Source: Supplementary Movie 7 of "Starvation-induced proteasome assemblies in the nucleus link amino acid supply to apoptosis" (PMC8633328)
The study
The authors deprive cultured mammalian cells of nutrients by placing them in HBSS (a salt solution with glucose as the only nutrient), then image where proteasome subunits are in the cell and test how the nuclear proteasome foci that form behave.

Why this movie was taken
It is a fluorescence recovery after photobleaching (FRAP) experiment. Human HCT116 colon cancer cells stably express PSMB4-GFP (green), a subunit of the proteasome's 20S catalytic particle. They were kept in HBSS for 6 h beforehand to induce foci. Imaging is by laser scanning confocal microscope (60x oil objective), single green channel, one panel. The methods give 10 frames before bleaching, then a full-power 488 nm scan of small chosen regions for 10 s. The white arrow marks one focus, presumably a bleached one, but the text does not say so. The printed clock runs from 00:00 to 02:28, labelled "s" but apparently minutes:seconds. No scale bar. 53BP1 foci and histone H2A domains were filmed separately for comparison.

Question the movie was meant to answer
What happens to the PSMB4-GFP signal at a focus after it is bleached, and over what time?

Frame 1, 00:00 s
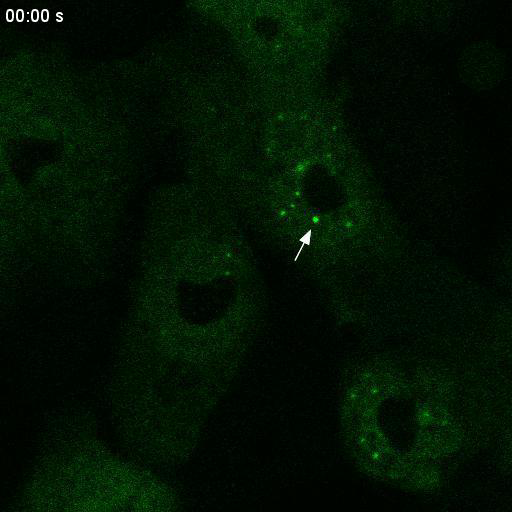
These HCT116 cells have spent 6 h without amino acids or serum, and part of their proteasome pool has gathered into nuclear foci. The proteasome's 20S barrel, capped by regulatory particles, degrades mostly ubiquitin-tagged proteins and recycles their amino acids. PSMB4 is a structural β subunit of that barrel, so PSMB4-GFP mainly reports 20S-containing particles, though it cannot show whether they are capped or active.

Proteasomes are normally spread through the nucleoplasm and cytoplasm, and much of the pool still is, as the diffuse haze shows. The large dark areas are probably nucleoli, which typically exclude proteasomes. In the arrowed cell about half the foci sit beside such an area, while several others lie well away from it, near the apparent edge of the nucleus. That fits the nuclear-periphery position reported for starvation-induced proteasome foci (PMC13465156). A smaller, rounded cell nearby also holds several foci; others show few or none in this optical plane, so the response looks uneven.

The arrowed focus is compact and the brightest in its cell, with no sign of bleaching, so this is evidently the pre-bleach state. Bleaching will destroy its GFP without necessarily removing the proteasomes. Recovery would then require unbleached particles to enter from the surrounding pool: rapid return would suggest a dynamic, possibly liquid-like condensate, while little return would suggest a tightly bound or solid aggregate. This single frame cannot distinguish them.

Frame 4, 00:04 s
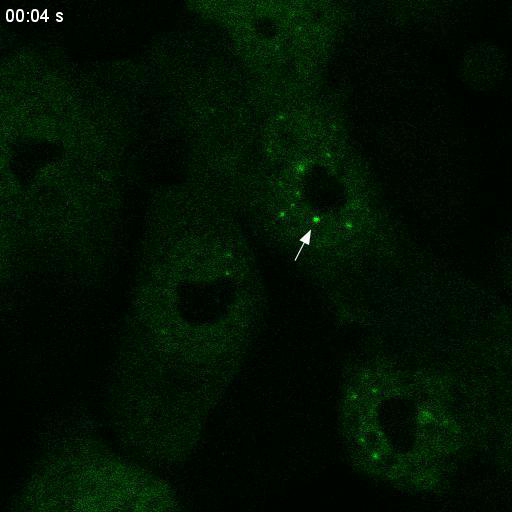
The proteasome foci hold steady over these four seconds, still before any visible bleaching. The arrowed focus keeps its place beside the probable nucleolus and stays the brightest in its cell, and its main neighbours keep the same arrangement. The fainter foci waver in brightness from scan to scan without a trend, which noise or slight movement through the thin optical plane could explain, so there is no sign that they are assembling or dissolving.

The foci are therefore not fleeting encounters between proteasomes; each persists for at least several seconds, and none visibly fuses or splits. That stability describes the structure, not its molecules: a focus can keep constant PSMB4-GFP brightness while individual 20S-containing particles enter and leave at equal rates, or because the same particles stay bound. The steady signal supplies the baseline for separating these possibilities once the GFP is bleached.

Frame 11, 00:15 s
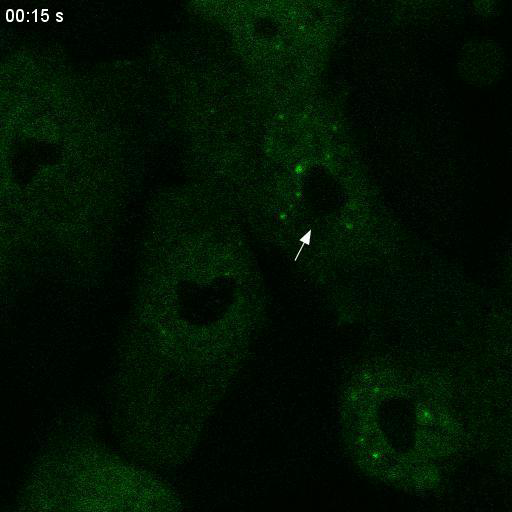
The arrowed focus has now been bleached, and so has much of the free proteasome pool around it. The focus stayed the brightest in its cell through about 00:13, then is indistinguishable from the surrounding nucleoplasm in the next scan. So abrupt a loss fits laser destruction of GFP rather than disassembly, and the proteasomes are presumably still there but dark. The other main foci in this nucleus remain visible, though the one on the arrowed focus's far side from its usual neighbour looks somewhat weaker.

The nucleoplasmic haze has lost about two thirds of its signal beside the focus and nearly half at the distance of the neighbouring foci, but almost nothing at the far end of the nucleus. The surrounding cytoplasm and other cells change little, so the loss is largely confined to this nucleus. Mobile proteasomes probably passed through the laser spot during the 10 s exposure, which the clock seems to omit because it advances only about 2 s. The nucleoplasmic particles are therefore mobile, and any recovery will have to draw on a pool short of working GFP.

No refilling is visible yet. If unbleached proteasomes exchange with those in the focus, signal should return at this same site.

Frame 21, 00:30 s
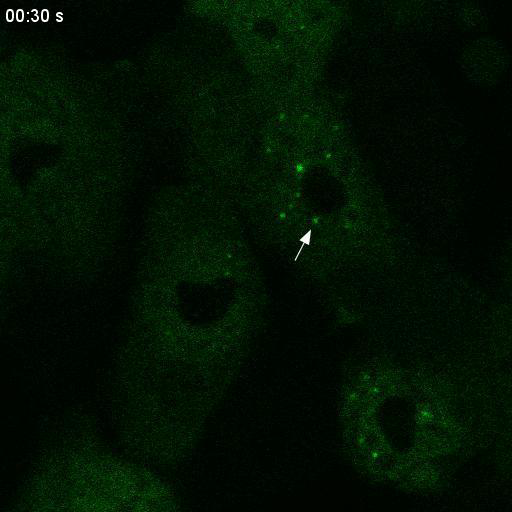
The arrowed focus is refilling with fluorescent proteasomes, so its contents exchange with the surrounding pool. PSMB4-GFP reappears as a faint spot at the bleached site by about 00:18, stays weak until about 00:22, and is distinct from 00:25 onward. By 00:30 it has regained about two fifths of its pre-bleach signal, still well below the brightest focus across the probable nucleolus, which it outshone before.

PSMB4 is built stably into the 20S barrel, so whole particles are probably swapping, bleached ones leaving as unbleached ones enter. No neighbouring focus visibly moves in or fuses. The haze beside the focus refills too, from about a third to about three fifths of its earlier level, while the far end of the nucleus begins to dim. Unbleached proteasomes are thus spreading through the nucleus into the depleted zone, the likeliest supply for the focus.

Refilling of this zone takes many seconds, so part of the focus's delay is supply rather than retention. The focus nevertheless lags the haze around it, which suggests that proteasomes are also held there for a time by binding partners. This argues against a solid aggregate but does not prove a liquid condensate. The focus on the arrowed one's other side has dropped to about half its pre-bleach signal; exchange with bleached particles, partial bleaching or movement out of the optical plane could each explain it.

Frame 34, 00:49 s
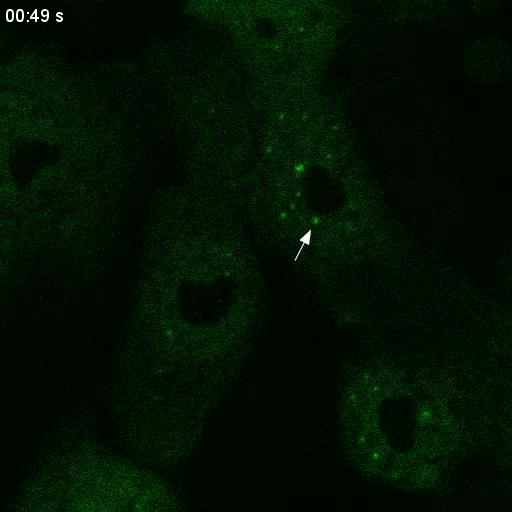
The arrowed focus goes on gaining fluorescent proteasomes, but far more slowly than in the first ten seconds or so after the bleach. Its signal rises from about two fifths to just over half of the pre-bleach level. At 00:30 it was about as bright as the neighbouring focus on the same side of the probable nucleolus, and by 00:49 it is somewhat brighter. It is still dimmer than the brightest focus in the nucleus, which it outshone before the bleach.

The haze around it has nearly stopped refilling, at roughly two thirds to three quarters of its earlier level, and the far end of the nucleus has settled a little below its own. The unbleached particles have thus largely mixed, and the depleted nuclear pool now limits how bright the focus can become. Because the focus remains further below its old level than the haze does, some bleached particles are probably still held there.

The signal has lasted over many scans at one position, making focal drift a weaker explanation. The other foci keep their arrangement without visible fusion. The one on the arrowed focus's other side has continued to fade, to about a third of its pre-bleach signal, although its counterpart at a similar distance has not faded comparably; movement out of the optical plane is the likelier cause.

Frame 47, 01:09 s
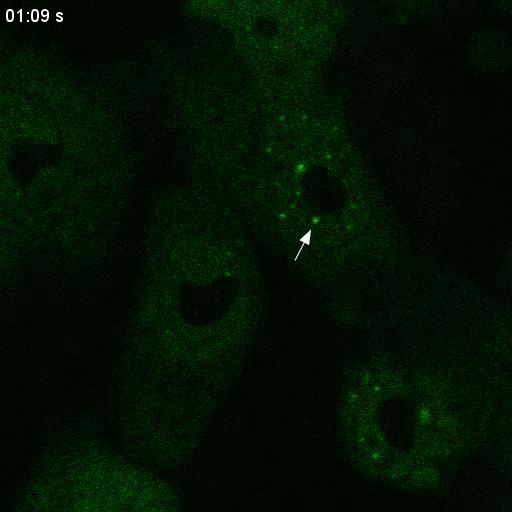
The arrowed focus is still gaining fluorescent proteasomes, slowly. At 00:49 it only modestly outshone the neighbouring focus on its side of the probable nucleolus. By 01:09 it is clearly brighter than that neighbour and close to the brightest focus in the nucleus, though still a little dimmer. The rise is small and uneven between scans, but it takes the focus from just over half to about three fifths of its pre-bleach signal.

Exchange therefore has not stopped after the fast early phase. The haze around the focus changes little over the same period, so slow mixing of the nuclear pool explains little of the gain. Bleached proteasomes held for tens of seconds are probably still leaving, with fluorescent ones taking their places. The focus has now fallen by about the same proportion as the haze beside it, which is what full exchange with a depleted pool would give. A large permanently trapped fraction looks unlikely, though a small one remains possible.

No focus visibly fuses with the arrowed one, and its fixed position suggests that the structure persists while its proteasomes turn over. Most other foci only flicker, but the weakened one on the arrowed focus's other side is now almost lost in the haze.

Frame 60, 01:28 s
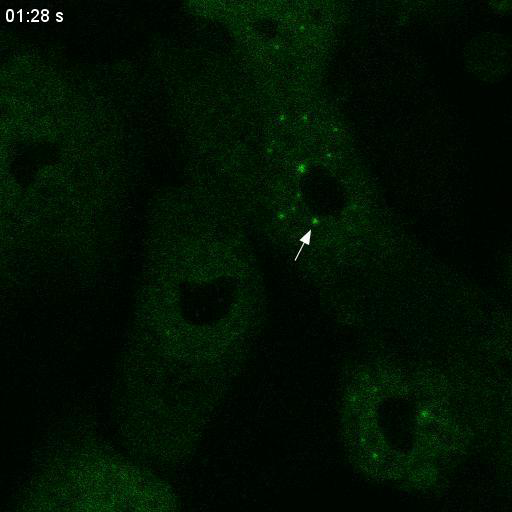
The arrowed focus has stopped visibly gaining fluorescent proteasomes. From 01:09 to 01:28 its PSMB4-GFP signal only flickers, staying above that of the neighbour on its side of the probable nucleolus and below that of the brightest focus, so the slow rise has levelled off or become too small to see.

A plateau need not mean that exchange has stopped. Once the bleached particles able to leave have mixed with the nuclear pool, fluorescent proteasomes probably enter and leave at equal rates. The focus stands at about three fifths of its pre-bleach signal, but the haze around it is also level at only about two thirds to three quarters of its own. Most of the shortfall is therefore explained by GFP lost from the nuclear pool. Any share left for tightly held particles is small, and its size depends on which part of the uneven haze is taken as the supply.

The other foci keep their arrangement without visible fusion. The fainter ones waver without a lasting trend, so the structures again outlast the turnover of their contents.

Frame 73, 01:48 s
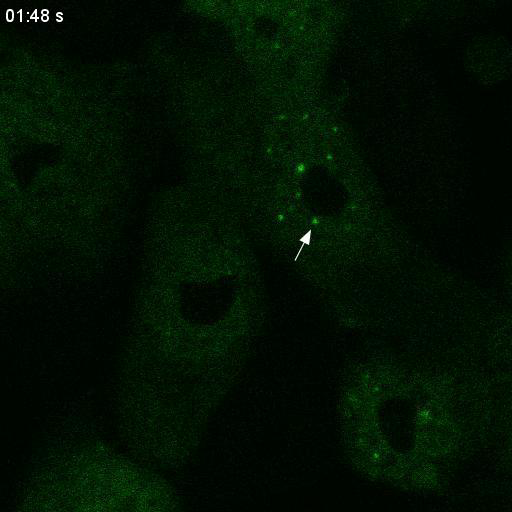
The arrowed focus holds its plateau: from 01:28 to 01:48 its PSMB4-GFP signal only flickers, looking a touch brighter around 01:42 to 01:45 and then falling back. It averages about a third brighter than the neighbour on its side of the probable nucleolus, and stays below the brightest focus. With no clear gain since about 01:09, the exchange visible here was largely complete within roughly a minute of the bleach. Any proteasomes still dark there either leave much more slowly or are balanced by bleached ones returning from the nuclear pool.

Other cells, which the bleaching laser did not touch, fade by only a percent or two over these twenty seconds, so bleaching by the imaging scans is not hiding a large continuing rise. The two foci farthest from the arrowed one look weaker at 01:48, but they have wavered like this before, so this is not evidence that they are dissolving. No foci visibly fuse or split.

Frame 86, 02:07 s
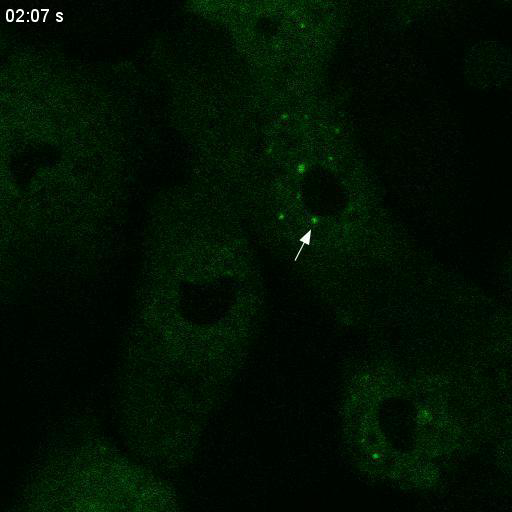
The arrowed focus shows no clear further change: from 01:48 to 02:07 its PSMB4-GFP signal flickers around the same level, about a third above its neighbour on that side of the probable nucleolus and still below the brightest focus. The plateau has now lasted about a minute. If a large share of dark proteasomes were still leaving over tens of seconds, a further rise should have shown by now.

The nucleoplasmic haze is just as steady and still below its pre-bleach level, most of all near the arrowed focus, so no substantial supply of fluorescent proteasomes is reaching this nucleus from the cytoplasm within two minutes. The remaining shortfall of the focus is therefore mostly working GFP lost from a nearly closed nuclear pool, with room for a minority of particles held for minutes or longer.

Of the two foci farthest from the arrowed one, which looked weak at 01:48, one is now brighter and the other fainter, which supports flicker or slight movement through the optical plane rather than dissolution. The set of foci keeps its arrangement around the nucleolus, with no visible fusion or splitting.

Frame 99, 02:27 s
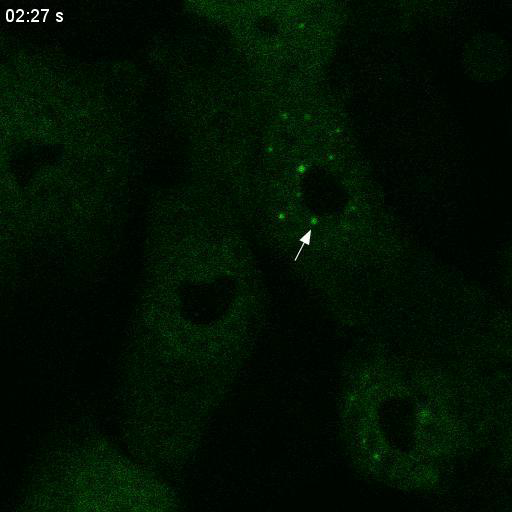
The arrowed focus ends the movie on its plateau: from 02:07 to 02:27 its PSMB4-GFP signal only flickers, close to its neighbour on that side of the probable nucleolus and still below the brightest focus. A faint spot between the arrowed focus and that neighbour shows around 02:18 to 02:24 and is lost again by 02:27. A spot at this same site was present from the start and has come and gone since, so it is probably one small persistent focus moving in and out of the optical plane rather than a new gathering of proteasomes.

Over the whole movie, fluorescent proteasomes returned to the bleached site within seconds and levelled off after about a minute, while the foci kept their arrangement without visible fusion. The focus regained about three fifths of its signal from a nuclear pool that was itself left at roughly two thirds to four fifths, so exchange was nearly complete. That points to a lasting structure whose proteasomes exchange with the nucleoplasm, which fits a dynamic condensate better than a solid aggregate. Reversible binding to a fixed scaffold would look similar, and a small slower fraction remains possible.

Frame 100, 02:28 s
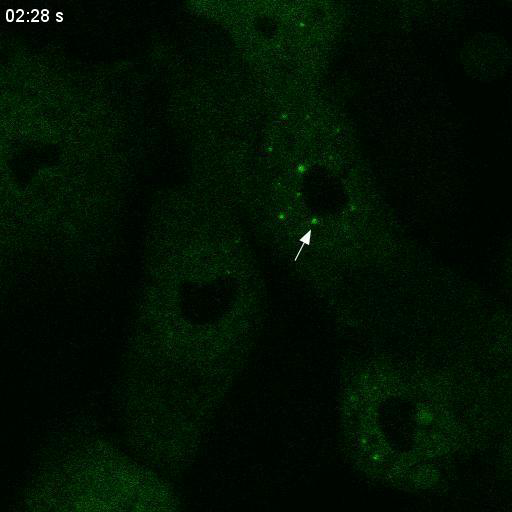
The proteasome foci show no real change in this last second. The arrowed focus keeps its regained PSMB4-GFP signal at the same site beside the probable nucleolus, close to its neighbour on that side and still below the brightest focus, so the plateau holds to the end of the movie.

Two of the fainter foci, one near the nucleolus and one of the pair farthest from the arrow, dim sharply between these two scans, while the others stay about as bright. The arrowed focus needed many seconds to exchange its proteasomes. If the faint foci turn over at a similar rate, one scan is too short for them to empty, so noise or slight movement out of the thin optical plane is the likelier cause. The conclusion stands: proteasomes turn over within a persistent focus, and this movie alone cannot tell a liquid condensate from reversible binding to a scaffold.

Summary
After 6 h in HBSS, these HCT116 cells keep most PSMB4-GFP, which reports 20S-containing proteasomes, diffuse, while some nuclei gather part of it into foci, both beside a probable nucleolus and near the nuclear edge. The arrowed focus was the brightest in its nucleus until about 00:13. By 00:15 it was bleached to the level of the nucleoplasm, and the haze beside it had lost about two thirds of its signal too. Fluorescent proteasomes reappeared at the same site by about 00:18, were distinct by 00:25 and increased more slowly until about 01:00 to 01:09. The signal then only flickered until 02:28, at about three fifths of its starting level.

No focus visibly fused with the arrowed one, and the depleted haze refilled as the far end of the nucleus dimmed, so unbleached particles probably came from the diffuse nuclear pool. PSMB4 is built stably into the 20S barrel, so whole particles probably exchange. The focus thus behaves as a lasting structure with mobile contents. It recovered with a half-time of about 13 s, against about 7 s for the haze beside it. Slow supply explains part of the delay, and the lag suggests transient retention by binding partners, though these are not seen here.

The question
The PSMB4-GFP signal is lost at the bleach, begins returning within seconds and levels off after about a minute. The movie answers this clearly for direction and timing: 00:00 shows the intact focus, 00:15 its loss, 00:30 about two fifths back, 01:09 about three fifths, and 02:07 and 02:28 the plateau. In the study's comparison FRAP movies, a bleached 53BP1 focus regained only about a tenth of its signal over the same time and a histone H2A domain almost none, so return this strong is not a general property of bright nuclear domains.

The partial recovery mostly reflects a depleted pool, because the nucleoplasm itself stayed at roughly two thirds of its earlier level beside the focus and about four fifths across the nucleus. A small slow fraction cannot be excluded. The clock probably omits the 10 s bleach, so exchange during it is unseen. One focus cannot separate a liquid condensate from reversible scaffold binding.

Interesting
The bleach of one small spot darkened about half the nucleoplasm and left the cytoplasm little changed; the loss then evened out partly within the nucleus and did not refill for two minutes. Nucleoplasmic proteasomes thus appear mobile but slow to exchange with the cytoplasm. I am confident of the pattern, less so of the rates, since the bleached volume above and below the plane is unseen. Repeated bleaching of an empty nucleoplasmic spot would test it.

The foci keep nearly the same arrangement for over two minutes while the arrowed one exchanges proteasomes. They may be tethered to chromatin or confined by it. I am confident of the arrangement, but not of tethering. Tracking them in 3D with labelled chromatin and nucleoli would test this.

The focus on the arrowed one's other side from its usual neighbour halved around the bleach and was almost gone by about 01:05. If foci exchange, unbleached ones should dim a little as bleached particles enter, but its counterpart at a similar distance dimmed far less and the brightest focus grew brighter. Movement relative to the optical plane is therefore the likelier cause, and my confidence is low. Some foci in the smaller, rounded cell also weakened, although the bleach did not touch that cell. Fast 3D imaging at lower laser power would tell.

